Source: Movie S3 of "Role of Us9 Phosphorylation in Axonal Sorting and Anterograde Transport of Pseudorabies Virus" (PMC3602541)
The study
The authors infect cultured rat superior cervical ganglion (SCG) neurons with pseudorabies virus (PRV) and test what two serines (S51 and S53) that become phosphorylated in the viral membrane protein Us9 do in the transport of virus along axons.

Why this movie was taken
It is one of three movies of Us9 serine mutants. This one should be PRV 456, in which serine 53 of Us9 is changed to alanine (S53A); file order and caption agree, though the methods text lists PRV 456 differently. Green: GFP-Us9 (viral membrane protein). Red: mRFP-Vp26 (viral capsid). Structures with both are counted as mature virions. Dissociated neurons, live epifluorescence, about 8 h after infection. Three stacked panels of the same axon: merge (top), red channel labelled TRITC (middle), GFP (bottom). The direction away from the cell body (anterograde) is to the right. Exposure 300 ms per channel; the printed clock runs from 1.2 to 179.6 s. Scale bar 10 µm.

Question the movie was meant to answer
With this mutant Us9, do Us9 and capsid puncta move along the axon, in which direction, and do they move together?

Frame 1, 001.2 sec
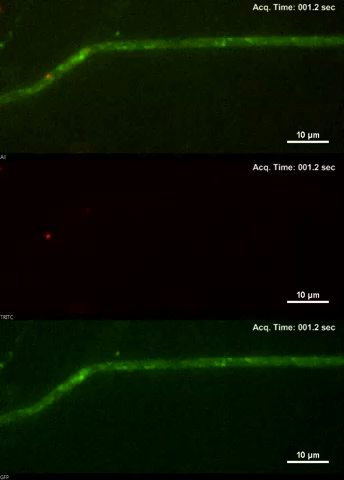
The system is an axon of an SCG neuron about 8 h into PRV infection, late enough for newly made virus to leave the cell body. From other work, capsids assembled in the nucleus acquire their final envelope from Golgi-derived membranes in the cell body, and the finished virion rides inside a transport vesicle. Us9, a tail-anchored protein in that membrane with its tail facing the cytosol, helps recruit the kinesin-3 motor KIF1A, with help from gE/gI. Without Us9, virions largely fail to enter axons. The S53A change removes one of two phosphorylated serines in the tail, so the question is whether this Us9 still gets virions onto plus-end-directed motors.

The mutant Us9 has clearly reached the axon: GFP-Us9 fills its whole visible length, with brighter patches, notably just before the bend, that probably mark vesicles or membrane accumulations. Capsids are far scarcer. mRFP-Vp26 marks one distinct punctum in the sloping proximal stretch and a much fainter one near the bend. Most Us9 membrane here therefore carries no detectable capsid. The bright capsid has no obvious Us9 peak of its own above the axonal signal, so whether it is an enveloped virion is unsettled, and one frame cannot show whether it is moving.

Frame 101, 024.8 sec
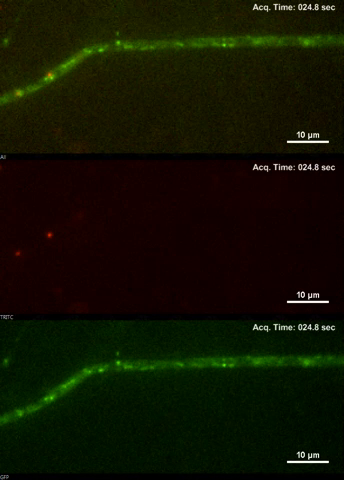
A second capsid has appeared in this stretch on the cell-body side, apparently by fast anterograde transport. Absent at 23.4 s, its mRFP-Vp26 punctum is about 4.5 µm inside the proximal edge at 24.8 s. If it came along the axon it averaged more than 3 µm/s; otherwise it rose into focus. It nearly coincides with a small, newly brightened GFP-Us9 punctum, as expected of a mature virion, so S53A Us9 probably still allows motor recruitment. A single position cannot yet prove direction.

The first capsid has barely moved in 24 s, so it is stalled, perhaps tethered or without engaged motors. A Us9 spot reached it from the cell-body side between about 4 and 10 s and then stayed, slightly offset, leaving the capsid's envelopment unsettled. The very faint capsid signal near the bend shifted about 2 µm toward the cell body early on, then blurred, too weak to call retrograde transport.

Elsewhere, Us9 membrane without detectable capsid is already being transported: in the distal stretch one spot advances about 20 µm between 11 and 19 s, near 2.5 µm/s. In earlier work Us9 was proposed to send vesicles carrying only viral membrane proteins, as well as virions, into axons (PMC2361720).

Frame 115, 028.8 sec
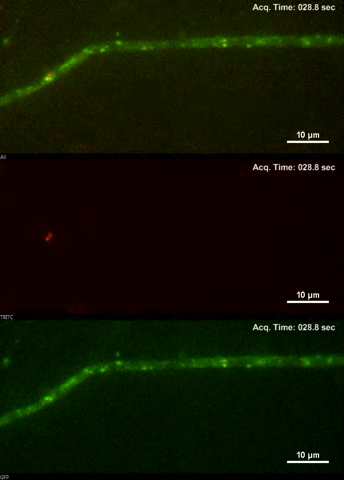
The second capsid is now clearly in sustained anterograde transport, which settles the direction left open earlier. Its mRFP-Vp26 punctum advances away from the cell body at every time point, covering about 8 µm in 4 s. It averages about 2 µm/s and speeds up from roughly 1.2 to 2.6 µm/s, with no visible reversal. Such a run is far too directed for diffusion and fits a kinesin on axonal microtubules, probably KIF1A.

Whether S53A Us9 rides along is less certain. The Us9 punctum seen with this capsid has left its earlier position, as co-transport predicts, but it cannot be followed cleanly against the axonal Us9. The capsid now overlaps the bright Us9 patch that was already beside the first capsid, so this overlap proves little.

The first capsid stays put with the newcomer about 1 µm behind it. An active motor therefore works right up to the stalled particle, making a local cause such as tethering or lack of engaged motors likelier than a general transport failure.

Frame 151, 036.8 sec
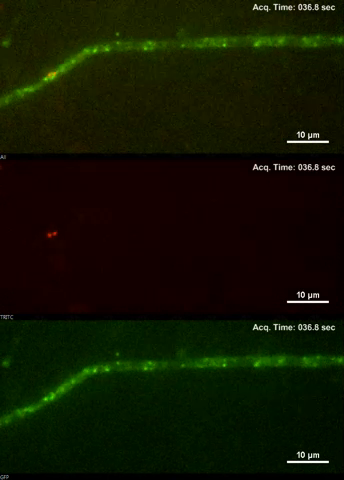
The second capsid's fast run ends on reaching the stalled one. Having averaged about 2 µm/s, it now hangs within roughly 1 µm of the first capsid. The two mRFP-Vp26 puncta stay paired to about 33 s and merge into one spot at 34-35.5 s. By 36.8 s they separate again, about 1.3 µm apart along the axon, with the leading one farther from the cell body than either was before. One capsid has therefore advanced, but their identities were lost in the overlap: the newcomer may have passed, or the older capsid may have been released or pushed ahead.

Two capsids pausing here weakens my earlier preference for a defect in the first particle alone. A local obstacle, such as a microtubule end or crowded membrane, is now plausible; motor detachment could also explain it.

The Us9 patch beside them now resolves into two spots, roughly paired with the capsids but slightly offset, which hints at, without proving, a mature virion in each.

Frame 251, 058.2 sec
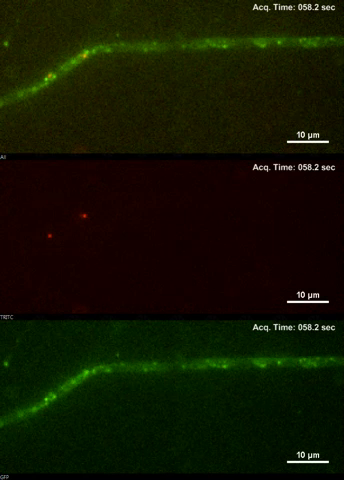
One capsid resumes anterograde transport while the other stays behind, so the site where they met is not an absolute block. The leading mRFP-Vp26 punctum pulls away toward the bend in two bouts of roughly 0.8-0.9 µm/s, with a slow phase of about 0.3 µm/s at 41-43.5 s. After gaining about 8 µm, it halts just before the bend by about 50 s and stays there. Run-pause-run movement fits a kinesin that detaches and re-engages, or a particle switching microtubules. These averages are below the earlier 2 µm/s run, perhaps because they include brief pauses.

The trailing capsid has not moved, which again favours tethering or lack of engaged motors on that particle.

The Us9 doublet remains beside the stalled capsid after its partner has left, which weakens my earlier hint of one Us9 spot per capsid. The leader nevertheless seems to carry Us9 of its own: as it moves, the axonal GFP-Us9 signal rises briefly where the capsid is and falls again behind it, with no such rise 2 µm to either side. This favours co-transport of S53A Us9 with the capsid, although resident membrane keeps it from standing out as a separate spot in every image.

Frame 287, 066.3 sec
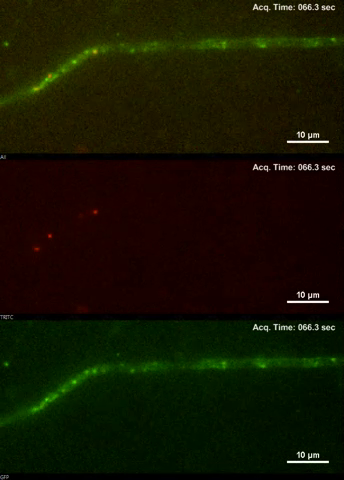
A third capsid has entered the axon by fast anterograde transport, so virions are still being delivered from the cell body. Its mRFP-Vp26 punctum appears at 63.6 s and covers nearly 6 µm by 66.3 s, about 2.2 µm/s, much like the second capsid's run. A brighter GFP-Us9 punctum advances close to it and coincides with it at 66.3 s. This is better evidence that S53A Us9 and capsid travel together, as in a mature virion, though Us9 patches already present in this stretch keep it short of proof.

The capsid paused before the bend also restarts at about 62-63 s and creeps roughly 2.8 µm into the bend, only about 0.7 µm/s, perhaps with briefly engaged motors. A faint Vp26 spot remains near its pausing site, possibly the weak capsid signal seen earlier. The stalled capsid still does not move, now about 4.5 µm ahead of the newcomer. Motor activity thus differs between particles in one axon, pointing to local or particle-specific control.

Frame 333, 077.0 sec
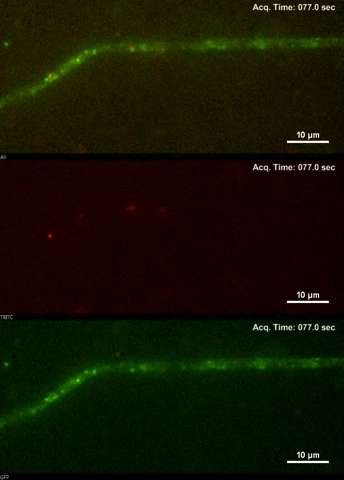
Two capsids are now in anterograde transport past the bend, while the stalled one stays put. The leading mRFP-Vp26 punctum turns its slow creep into a long run, covering about 16 µm at roughly 2 µm/s and pausing from about 74-75 s. The creep was probably the start of this run.

The third capsid reaches the stalled one by 67.6 s, stays within about 1 µm of it until 70.3 s, then one capsid leaves while another remains at exactly the old position. The newcomer most simply passed, though a swap is possible. This makes a general obstacle unlikely and favours tethering or missing motors on the stalled particle. The last step reaches about 6 µm/s, the upper end of speeds reported for wild-type PRV in axons (PMC7010296).

GFP-Us9 leads this capsid by about 1-1.5 µm at 71.6 and 73.0 s, but there it overlaps a Us9 spot that then stays behind just before the bend. The cleaner evidence follows: a small Us9 spot appears 3.7 µm ahead at 75.6 s and 2.4 µm ahead at 77.0 s, in membrane that held no such spot. A lead that grows with speed is what one moving virion gives when the channels are exposed in sequence, so S53A Us9 and capsid probably travel together.

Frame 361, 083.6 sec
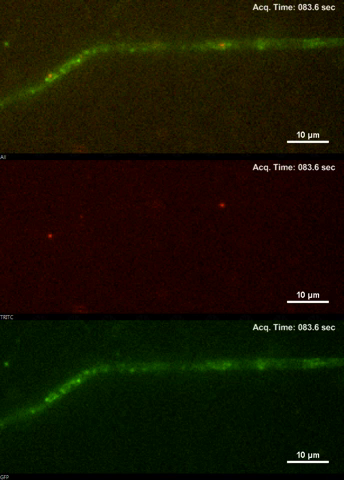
A capsid again makes a pause-and-run passage beyond the bend, while another particle and the original stalled one stay behind. The third capsid covers about 5.5 µm to reach the paused leader by 78.3 s, slows to 1 µm/s or less beside it until 81.0 s, then one bright mRFP-Vp26 punctum runs about 14 µm in 2.6 s. A faint, blurred capsid signal remains near the meeting point. Since the newcomer was the brighter of the two, it probably overtook, though their identities blur in the overlap. This run averages above 5 µm/s, fast for a single kinesin, but wild-type PRV particles in axons also reach up to about 6 µm/s (PMC7010296); several cooperating motors are one possible explanation.

The Us9 signal strengthens the case for co-transport. A GFP-Us9 punctum coincides with the capsid at 79.6 s, when it moves slowly, but leads by roughly 1.5-4 µm during fast steps, lying about half-way to the capsid's next position, as sequential exposure of one moving virion would produce. By 83.6 s the capsid overlaps a pre-existing Us9 patch, so that overlap alone adds little.

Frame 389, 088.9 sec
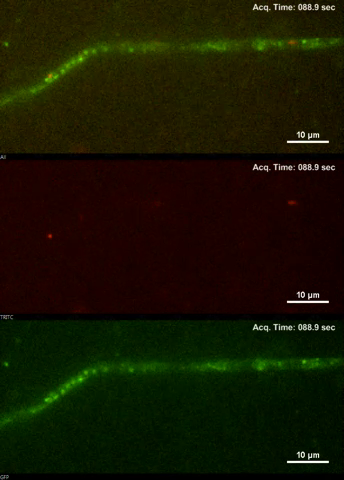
The third capsid, if it was indeed the overtaker, keeps up its anterograde run toward the distal axon without a visible pause. Its mRFP-Vp26 punctum covers about 17 µm in 5.3 s, averaging 3.2 µm/s, with steps of roughly 2.3 to 4.5 µm/s. By 88.9 s it is stretched along the axon, as motion during the exposure would produce; the stalled capsid stays sharp, so lost focus across the field is unlikely. The motor team therefore probably remains engaged, though its number and type are not visible.

The capsid passes directly through a bright Us9 patch, so this accumulation does not block transport and may simply be membrane beside the track. A GFP-Us9 spot brightens about 1.5 µm ahead at 87.6 s and another lies nearly 3 µm ahead at 88.9 s. This again fits one S53A virion imaged sequentially, although weaker Us9 signal already present there limits certainty.

The original stalled capsid has not moved, and a faint capsid signal lingers at the former meeting point.

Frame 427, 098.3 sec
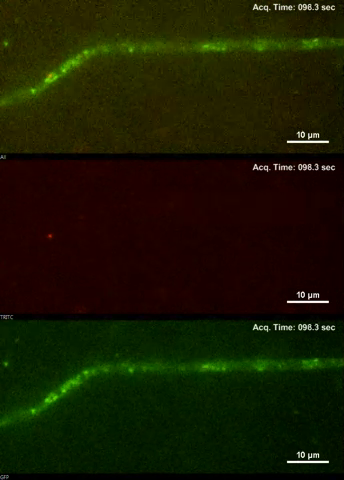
The axon exports the third capsid, if it was the overtaker, toward its distal end while a second cargo, Us9 membrane without detectable capsid, starts a fast run behind it. The mRFP-Vp26 punctum advances about 3 µm by 90.3 s, halts until 91.6 s, then covers roughly 6 µm by 94.3 s, about 2.3 µm/s on average, and next runs past the imaged segment.

Its stop tests co-transport. While the capsid is still, a GFP-Us9 punctum coincides with it, whereas Us9 appeared ahead during the fast run. This strongly supports one S53A virion imaged in sequential exposures.

The bright Us9 spot that had been parked just before the bend since about 73 s leaves at 90.3 s. It, or a vesicle from the same place, enters the distal stretch and covers about 30 µm by 98.3 s, accelerating to 4-5 µm/s, with no Vp26 beside it. S53A Us9 membrane therefore probably runs anterogradely without a capsid. Another Us9 spot comes in from the cell-body side from about 89 s and stops at 93 s about 5 µm proximal to the stalled capsid, which has not moved.

The faint, blurred signal at the former meeting point drifts several µm distally, too weakly to assign to a motor.

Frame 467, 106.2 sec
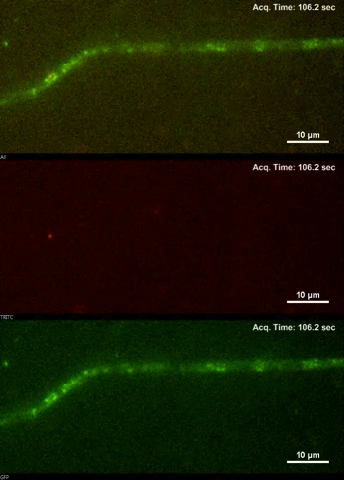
The axon's main traffic over these 8 s is one S53A Us9 vesicle running anterogradely without detectable capsid. Its GFP-Us9 spot can be followed at every time point, passing the distal Us9 accumulations and covering about 31 µm to the end of the imaged segment, near 4 µm/s, with no mRFP-Vp26 punctum beside it. Counted from its probable start before the bend, it travels about 60 µm. Such speed and persistence fit kinesin transport, so the mutant Us9 can reach the distal axon in membrane that lacks a capsid. The larger Us9 accumulations stay in place as it passes, as expected of mostly resident membrane.

No new capsid enters, so virions are arriving singly and intermittently from the cell body. The original capsid has held its place for more than 100 s while others passed, which makes lasting tethering or absent motor engagement more likely than a brief pause. Its neighbouring Us9 spots also persist.

The faint, blurred Vp26 signal beyond the bend shifts about 6 µm toward the cell body between 102.3 and 106.2 s. Its centre lies about 1 µm off the axon's midline, near the edge, so retrograde transport inside this axon is possible but not established.

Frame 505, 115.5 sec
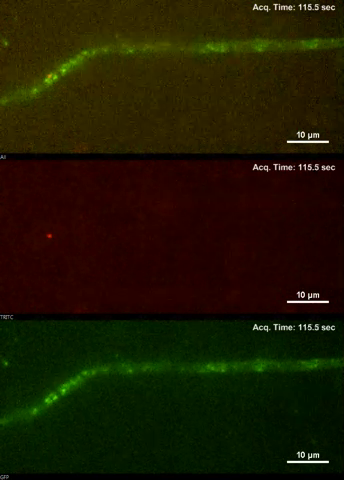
The axon carries no visible capsid traffic over these 9 s: the original capsid stays stalled, and no new one has entered since the third at 63.6 s. Virion supply to this stretch is therefore sparse, though three capsids cannot give a rate. The quiet spell probably reflects few virions leaving the cell body rather than transport failure, since earlier capsids ran well along the same axon.

The faint, blurred Vp26 signal beyond the bend hovers near the same place until about 113 s, then fades below detection. The few-µm shift toward the cell body that I raised earlier does not continue, so retrograde transport now looks less likely; loss of focus or bleaching could explain the fading.

The Us9 membrane beside the stalled capsid resolves into a tight cluster of spots that stays with it, perhaps vesicles held at the same site. The larger distal Us9 accumulations also hold their places, as expected of mostly resident membrane.

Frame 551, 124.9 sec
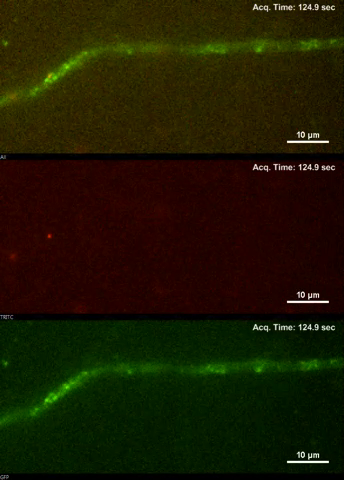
A fourth capsid enters the axon from the cell-body side, ending the quiet spell, but soon pauses. Its mRFP-Vp26 punctum is absent at 116.9 s, lies about 1 µm inside the proximal edge at 118.2 s, and moves about 2 µm away from the cell body by 120.9 s. It then holds still through 124.9 s, about 10 µm short of the original stalled capsid. Its motors have probably disengaged, or it has met a local obstacle. Pausing is therefore not confined to one site in this axon.

This capsid has no clear GFP-Us9 punctum above the diffuse axonal signal, so it adds no support for co-transport. It also looks blurred while stationary, so it probably lies out of focus, which would hide a small Us9 spot too.

The faint Vp26 signal near the former meeting point beyond the bend is weakly detectable again by 123.6 s, making focus a better explanation than bleaching for its earlier fading. The original capsid and neighbouring Us9 cluster stay put.

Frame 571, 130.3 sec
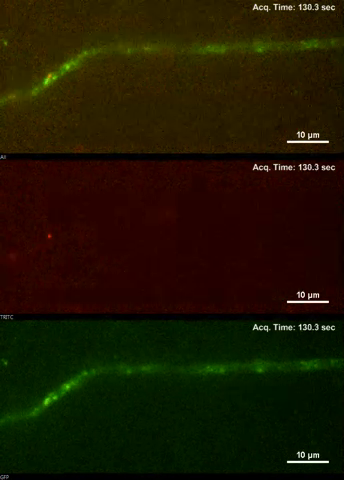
The fourth capsid remains paused, so its motors have now produced no net movement for almost 10 s. Its mRFP-Vp26 signal holds the same position about 10 µm short of the original capsid and dims only in the last image; because it is blurred and the background drops too, this need not mean that it left. It still has no distinct GFP-Us9 partner, leaving its envelopment open. Long pauses in two separated particles fit poor motor engagement or local tethering, while the absence of new arrivals still points to sparse supply.

The original capsid and its cluster of Us9 membrane also stay put. Beyond the bend, a dim Us9 spot moves slowly away from the cell body: it leaves the bend at about 120 s, passes an older stationary spot near 126 s and lies 3-4 µm beyond it by 128.9 s, averaging about 1 µm/s. It has no capsid of its own, since the faint Vp26 haze lies several µm farther along. This is probably a capsid-free vesicle carried by intermittently engaged motors, slower than the fast Us9 run seen earlier.

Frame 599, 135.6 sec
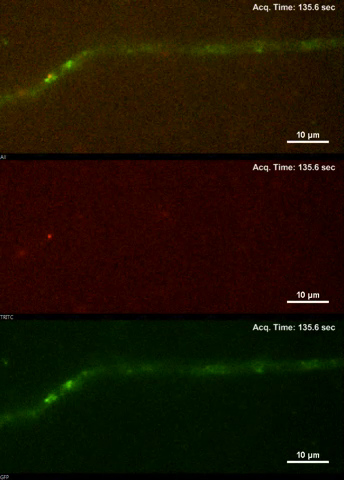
The fourth capsid briefly resumes anterograde transport, so its long pause was reversible. Its blurred mRFP-Vp26 signal holds until 131.6 s, advances about 2 µm by 132.9 s (roughly 1.5 µm/s), then makes little further progress, stopping about 8 µm short of the original capsid. A short step between pauses fits motors that re-engage and soon detach, or a track that ends or is obstructed. The dimming I noted at 130.3 s was therefore not departure.

This step occurs without a discrete GFP-Us9 punctum moving alongside. The axon holds only diffuse Us9 there, so the capsid's envelopment remains unresolved; its blur could hide a small Us9 spot.

The original capsid does not move, but Us9 membrane leaves its side. A bright GFP-Us9 spot at the capsid at 131.6 s advances about 5 µm by 135.6 s, roughly 1.3 µm/s, into the Us9 cluster 5-6 µm distal. No Vp26 goes with it, so this is probably a capsid-free vesicle released from the same site, and the capsid lacked whatever motor engagement the vesicle had. The faint Vp26 signal beyond the bend returns at nearly the same place, consistent with a paused, out-of-focus capsid.

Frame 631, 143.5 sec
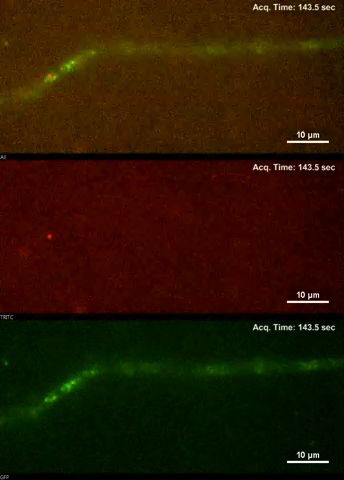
The axon's clearest traffic is now Us9 membrane without a detectable capsid, in two places. A GFP-Us9 spot, probably the one that left the original capsid's side, separates from the distal side of the cluster by 136.9 s and advances about 2.5 µm by 138.2 s, roughly 2 µm/s. It then slows and settles at the start of the bend by about 140.9 s.

A second, dimmer Us9 spot enters from the cell-body side at 135.6 s, passes the paused fourth capsid by 138.2 s and reaches the cluster at the original capsid by about 141 s, near 2 µm/s; Us9 brightening then advances through that cluster. No mRFP-Vp26 punctum moves with either. These are probably kinesin-driven vesicles, so S53A Us9 membrane moves anterogradely without a capsid too, and it moves past a capsid that does not.

The fourth capsid makes less than about 1 µm of net progress and again has no discrete Us9 partner, so its short step has given way to another pause. The original capsid also remains stalled.

Beyond the bend, the faint capsid may shift about 2 µm distally by 139.6 s before fading below detection, too weak to call a restart.

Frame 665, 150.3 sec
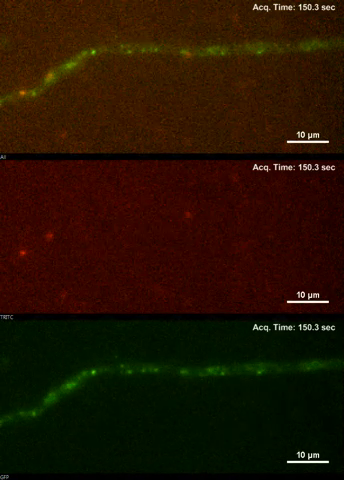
The axon's capsids stay paused, but its Us9 traffic does not: a GFP-Us9 spot without its own capsid runs from the cluster distal to the original capsid through the bend and beyond. It covers nearly 28 µm in under 7 s, about 4 µm/s, and is clearest from 147.6 s; before that the axon is blurred, so its link to the vesicle that entered earlier is probable rather than certain.

A shift in focus lets the paused particles be judged better. The fourth capsid sharpens into a compact mRFP-Vp26 punctum without moving more than about 1 µm, while the original capsid blurs in place, so the two lie at different depths and both remain stalled. Even in better focus, the fourth capsid has at most a weak Us9 spot, and the brighter one lies 2-3 µm farther distal. Blur alone therefore no longer explains its missing clear partner: it may carry little S53A Us9 or lack an envelope.

Beyond the bend, the faint capsid reappears as a distinct punctum, now about 3-5 µm distal to where it was last clear. The Us9 spot about 1 µm from it at 150.3 s is the running vesicle, so that overlap need not mean a mature virion.

The Us9 spot that settled at the bend stays there.

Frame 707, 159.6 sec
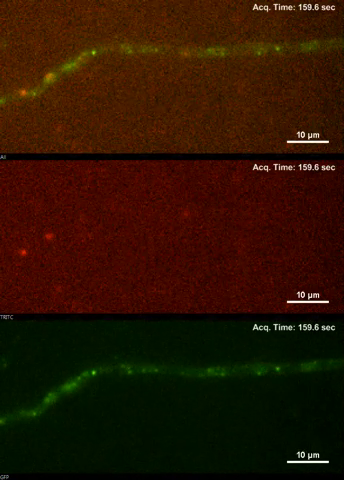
The axon's clearest traffic is again S53A Us9 membrane without a detectable capsid, now in the distal stretch. The GFP-Us9 spot that lay beside the faint capsid at 150.3 s runs on about 7 µm by 151.6 s, slows through a resident cluster to 1-2 µm/s, emerges on its distal side by 155.6 s, passes an older stationary spot near 158.3 s and lies roughly 4 µm beyond it by 159.6 s. It covers about 22 µm in 9 s, near 2.4 µm/s with fast and slow phases, and no mRFP-Vp26 accompanies it. This strengthens the earlier case for capsid-free anterograde transport of the mutant Us9.

The faint capsid beyond the bend stays behind when the vesicle leaves, so their closeness at 150.3 s was a passing encounter and gives no support for a mature virion there.

All three capsids stay paused while this vesicle runs, so motors remain active in the axon and the pauses are probably particle-specific or local. The fourth capsid still lacks a clear Us9 partner.

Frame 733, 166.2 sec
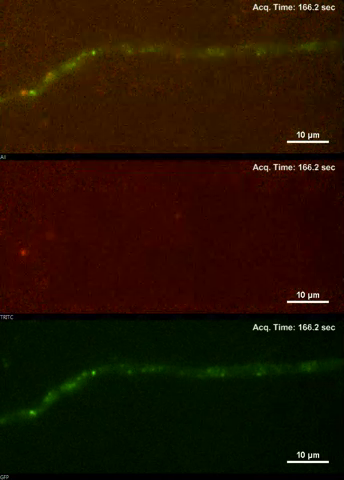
S53A Us9 membrane again moves anterogradely without a detectable capsid. A GFP-Us9 spot at the proximal edge advances to the fourth capsid by 162.3 s and merges with the resident Us9 spot about 2 µm beyond it by 163.6 s, averaging near 2 µm/s. The merged spot stays brighter, as expected if a vesicle has stopped there. The vesicle overlaps the capsid only briefly and the capsid stays put, showing how chance overlap can mimic a mature virion.

The distal Us9 vesicle pauses until about 160.9 s, then advances some 7 µm by 163.6 s, near 2.5 µm/s, and another 7 µm by 164.9 s, about 5 µm/s, before it leaves the imaged segment. A pause followed by a faster run fits motors that re-engage.

Beyond the bend, the faint capsid shifts about 2 µm toward the cell body by 163.6 s, in successive small steps, while the original capsid holds its position. This reopens slow retrograde movement, which I had discounted; dynein or passive drift could explain it, and the signal is weak.

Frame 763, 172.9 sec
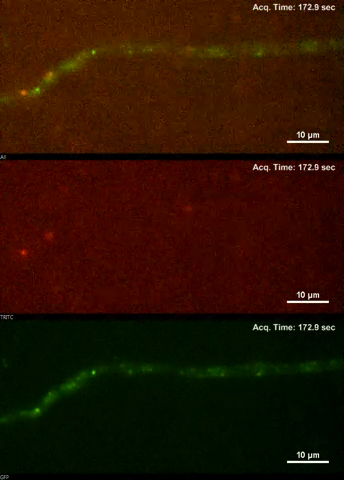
The Us9-marked membrane and the fourth capsid begin to part, which further argues against their being one mature virion. The bright GFP-Us9 spot sits about 2 µm ahead of the capsid until 171.6 s, then steps roughly 1 µm away from the cell body by 172.9 s, while the mRFP-Vp26 punctum does not move. A vesicle whose motors have just re-engaged would do this, though one short step cannot show a sustained run.

Beyond the bend, a Us9 spot without Vp26 creeps about 2.5 µm toward the cell body by 170.3 s, roughly 0.6 µm/s, then turns back distally. Such slow movement both ways fits kinesin and dynein pulling on the same membrane, or loose tethering, and is not a fast retrograde run.

The faint capsid nearby shifts about 2 µm distally by 167.6 s and then roughly holds there when detectable. This reverses the earlier shift toward the cell body, so I withdraw net retrograde transport as the likely reading; its sideways displacement also allows passive movement.

The original capsid and the Us9 spot at the bend stay put, and no new capsid arrives, so virion supply remains sparse.

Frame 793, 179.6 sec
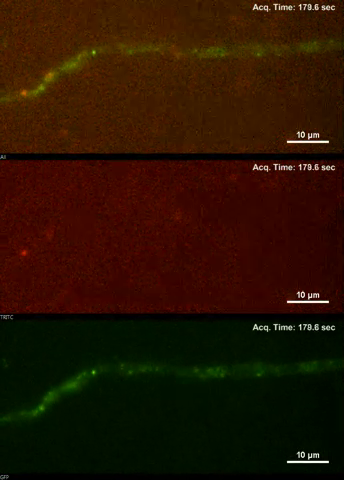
The Us9-marked membrane keeps separating from the fourth capsid, so the two are very unlikely to be one virion. The GFP-Us9 spot creeps about another 1.3 µm away from the cell body, mostly by 174.2 s, while the mRFP-Vp26 punctum holds still, leaving them about 4.5 µm apart. This slow creep is not a kinesin-like run; weakly engaged motors or tethering could explain it.

The original capsid stays stalled to the end. The faint signal beyond the bend wanders about 4 µm toward the cell body, then partly back, and drifts to the axon's edge. Similar weak spots now appear outside the axon, so my earlier reading of it as a motor-driven capsid is doubtful.

Overall, this axon shows that S53A permits fast anterograde capsid transport. The third capsid gives the best evidence of Us9 moving along, the leader weaker evidence of the same, and several long Us9 runs had no detectable capsid. Movement toward the cell body was limited to a slow, reversing Us9 spot and the unreliable faint signal. One axon cannot show whether transport efficiency is normal.

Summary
New PRV particles leave the neuron's cell body and ride kinesin motors along axonal microtubules, probably KIF1A recruited through Us9, with kinesin-1 recruited through gE/gI also possible (PMC11784224). Here S53A Us9 filled the axon throughout, much of it in resident clusters, while capsids arrived singly. One capsid stayed at its site for essentially all 180 s, although an identity swap during encounters cannot be excluded. A second was in view by 24.8 s, ran at about 2 µm/s, and paused beside the first; one of the pair then moved on to the bend by about 50 s. A third entered at 63.6 s, apparently passed the stalled capsid, met the leader beyond the bend at 78.3 s, and one bright capsid ran on, leaving view after 94.3 s. A fourth entered at 118.2 s and mostly paused. Us9 spots without detectable capsid ran anterogradely too: about 20 µm at 11-19 s, about 60 µm at roughly 4 µm/s at 88.9-106.2 s, from the stalled capsid to the bend at 131.6-141 s, and, probably as one vesicle, along the whole segment at 135.6-164.9 s. Motors therefore worked, but intermittently and particle by particle.

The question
The movie largely answers it. Capsids clearly move, and every fast, clearly tracked capsid run is anterograde (24.8-28.8, 36.8-48.9, 63.6-67.6, 66.3-74.3, 70.3-78.3 and 81.0-94.3 s), with peak speeds near 6 µm/s, like the upper range of wild-type PRV (PMC7010296). Us9 puncta move anterogradely as well. Movement toward the cell body was limited to one slow, reversing Us9 spot (about 165-173 s) and the faint wandering signal beyond the bend, which lies near the axon's edge and is unreliable. Co-movement is best supported for the third capsid: Us9 coincides with it when it is slow or stopped (79.6 and about 91 s) and lies about half-way to its next position in fast steps (75.6-88.9 s), as sequential exposure would produce. A weaker travelling Us9 rise accompanies the leader. The fourth capsid and its neighbouring Us9 spot separate (171.6-179.6 s), and much Us9 runs alone, so not all travel together. Without wild-type or Us9-null axons, transport efficiency cannot be judged.

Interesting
First, arriving capsids slowed or paused beside another capsid in three encounters (about 29-37, 67.6-70.3 and 78.3-81.0 s). Shared tracks or local obstacles could cause this, but so could chance; confidence is low to moderate. Many encounters compared with randomised positions, with microtubules labelled, would test it.

Second, one capsid stayed fixed while other capsids passed it and while a Us9 vesicle left its side (131.6 s). The stall is clear; its cause, tethering or missing motors, is a guess. Labelled KIF1A, followed by correlative electron microscopy of the same particle, could show whether motors, envelope or a vesicle are present.

Third, long Us9 runs lacked any detectable capsid, while the fourth capsid moved a few µm without a clear Us9 partner. The former fits the proposal that vesicles carrying only viral membrane proteins also enter axons (PMC2361720); confidence is moderate. The latter may carry little Us9, or be unenveloped and use another motor route; confidence is low, because it was blurred while moving. Simultaneous two-channel imaging with a second envelope marker, such as tagged gM, would distinguish these.

